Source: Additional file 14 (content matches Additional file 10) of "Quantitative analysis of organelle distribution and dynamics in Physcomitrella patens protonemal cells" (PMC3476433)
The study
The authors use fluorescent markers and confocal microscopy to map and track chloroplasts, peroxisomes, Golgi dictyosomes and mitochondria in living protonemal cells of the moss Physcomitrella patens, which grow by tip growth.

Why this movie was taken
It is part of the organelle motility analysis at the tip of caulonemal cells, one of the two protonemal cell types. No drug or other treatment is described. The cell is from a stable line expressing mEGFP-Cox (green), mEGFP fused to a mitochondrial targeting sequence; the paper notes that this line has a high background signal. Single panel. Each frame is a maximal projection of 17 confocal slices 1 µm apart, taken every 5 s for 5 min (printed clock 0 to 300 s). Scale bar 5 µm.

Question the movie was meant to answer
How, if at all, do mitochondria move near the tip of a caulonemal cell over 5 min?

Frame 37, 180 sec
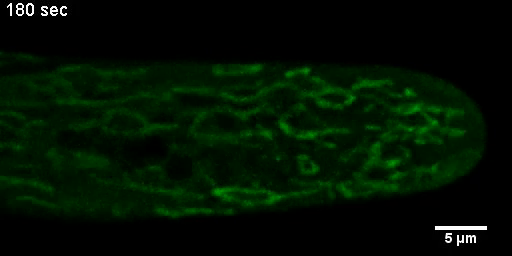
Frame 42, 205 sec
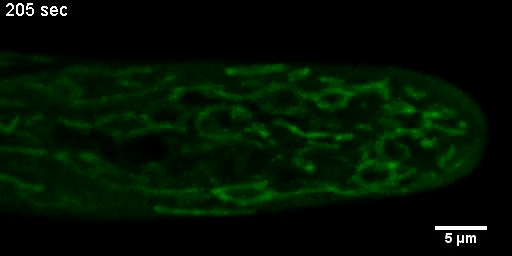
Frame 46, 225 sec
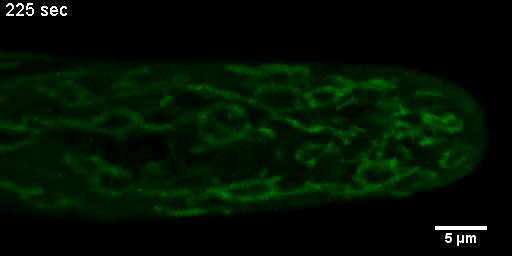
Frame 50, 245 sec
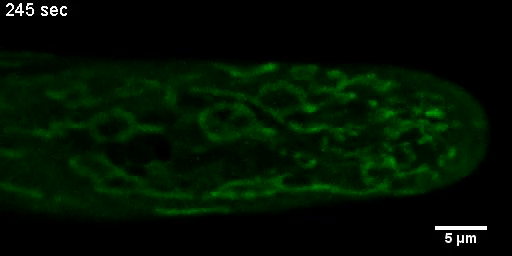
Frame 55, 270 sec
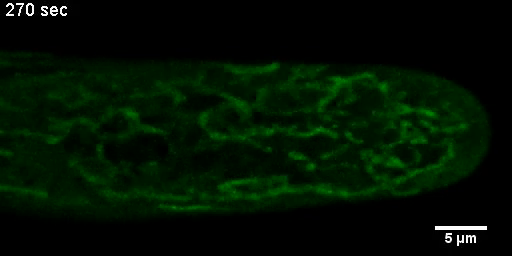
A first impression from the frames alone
A bright knot stays fixed on a subapical ring while the ring reshapes around it. Seen: from 180 to 255 s a compact bright spot stays within about 0.5 µm at the same corner of a 3-4 µm ring. The ring's walls round, square off, thin and partly open, and threads next to it come and go. A ring with a dark centre occupies nearly this site from about 145 s, so this is more lasting than the notes imply (they report a ring behind the dome opening by 180 s). The site barely follows the advancing dome. Inference: the knot could be a tethering point (cortex, ER or another organelle) around which a flexible mitochondrion pivots. It could also be a junction of several mitochondria, or a segment running along the optical axis.

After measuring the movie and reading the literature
Bright mitochondrial spot lingers beside dark bodies
In one growing moss tip cell, one bright patch of mitochondria stayed in the same place for over a minute beside a dark round body, perhaps a chloroplast or vacuole, while most other bright mitochondrial spots moved; what held it there was not tested.

Two limits come first. This is one spot in one cell, and the movie has no depth, chlorophyll or ER information, so what holds the spot could not be tested.

Mitochondria near this moss tip are mostly long threads that slide, bend and cross. The first reader picked out a bright spot that seemed to stay still while a ring beside it changed shape. The spot is real: from 180 to 255 s it stays within 0.30 µm of its mean position, nearly independent of how it is tracked, and it is already there at about 155 s. Most bright maxima in the movie move about 1 µm in that time, and the spot is in the steadiest 1% of 2,012 tracks. It is not unique: 4 of 646 bright tracks elsewhere, from two sites, are as still, and two of the ring's walls are about as steady. Saturation, bleaching and repeated frames do not explain it.

By eye the spot sits at the edge of one dark body, with a second on its inner side. The lower body has the size and roughly the position of a chloroplast, and the paper's still image shows chloroplasts among mitochondria there; the upper one is rather close to the tip. I therefore favour threads bunched beside slow organelles, at about even odds. Several measurements weaken this. An automatic count finds two hollows near the spot in only 2 of 16 frames, and one equally steady site has none. Later the bright maximum drifts 1.4 µm tipward while the lower body drifts 2.1 µm. Their y steps and trend-free x positions are correlated, but their x steps are not, and 7 of 26 other maxima drift as far. In another cell most chloroplasts wander more than this spot does.

The spot also changes shape and loses its peak in one frame. Since every image is a maximum projection of 17 slices, overlap, a vertical segment and fusion cannot be told apart. Whether the site ignores the advancing dome cannot be judged either: the dome moved only about 0.2 µm.

The source paper does not show this spot in any of its six figures, but says that mitochondria move mainly around the same position, with some stop-and-go. The nearest case found is an Arabidopsis mitochondrion that stayed within 0.5 µm of a plastid for 200 s. What is left as new is one moss example without a mechanism. The unprojected stacks and a chlorophyll channel would settle it.

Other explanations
1. Projection overlap or a thread along the optical axis as the sole cause (about 25%). For: each frame is a maximum projection of 17 slices 1 µm apart; the spot changes shape and loses its peak in frame 39. Against: chance overlap should not usually stay within 0.3 µm for 75 s. Not testable without stacks.
2. Fusion junction of several mitochondria (about 12%). For: walls and side threads meet there in frames 38-44. Against: fusion cannot be told from overlap here.
3. Specific tether to cortex or ER (about 10%). For: steadiest 1% of tracks. Against: the bright maximum later moves 1.4 µm, if it is the same object; 2 other sites and 2 walls are as steady. No ER or membrane marker.
4. Artefact of drift, saturation, repeated frames or tracker bias (about 3%): frames are distinct, the smoothed peak is about 120 of 255, and the same tracker finds moving maxima.

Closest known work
Nearest: PMC8990311 (opened at passages): one Arabidopsis mitochondrion stayed at or within 500 nm of a plastid envelope for 200 s, with ER between organelles; same: lasting dwell of a mitochondrion; differs: plastids and ER imaged, no tip growth. It also states that sustained proximity is not usual in unstressed plants, which weakens a general contact reading.
PMC7935954 (opened at passages): Arabidopsis mesophyll mitochondria wiggle, about 42% continuously associated with chloroplasts within 30 s; same: confined motion; differs: species, cell, punctate mitochondria, chloroplasts imaged.
PMC7125145 (opened at passages): 78% of trapped tobacco mitochondria stay attached to ER (n = 64); a direct tether test that is absent here.
PMC3476433 (source, opened): confined mitochondrial motion in the same cell type.
PMC13012880 (abstract opening only).
Left as new: one 75-s case of a steady bright segment on a mitochondrial ring in a moss tip cell; no mechanism.

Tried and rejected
Repeated frames, saturation, strong bleaching: rejected.
Tracker dependence: small.
Uniqueness: rejected, 2 other sites as steady.
All walls move more than the spot: rejected.
Dome comparison: underpowered.
Steadiness explained by lying between two hollows: not supported by the automatic count; that count uses a fixed darkness cut-off and misses shallow hollows, so it is weak either way.
Specific co-drift with the dark body: only partly supported, 7 of 26 other maxima drift as far.
Threshold hollow tracking jumped for the upper hollow, so only the lower one was used.
Chloroplast tracks in Additional file 11 (198 crude tracks, median excursion 0.78 µm per 75 s; 2.5% at or below 0.30 µm) come from another cell: the spot is steadier than most chloroplasts there, which goes against its simply being a chloroplast-held point.
Searches 23, 24, 27, 28 gave no moss mitochondrion-chloroplast tracking paper but the source.

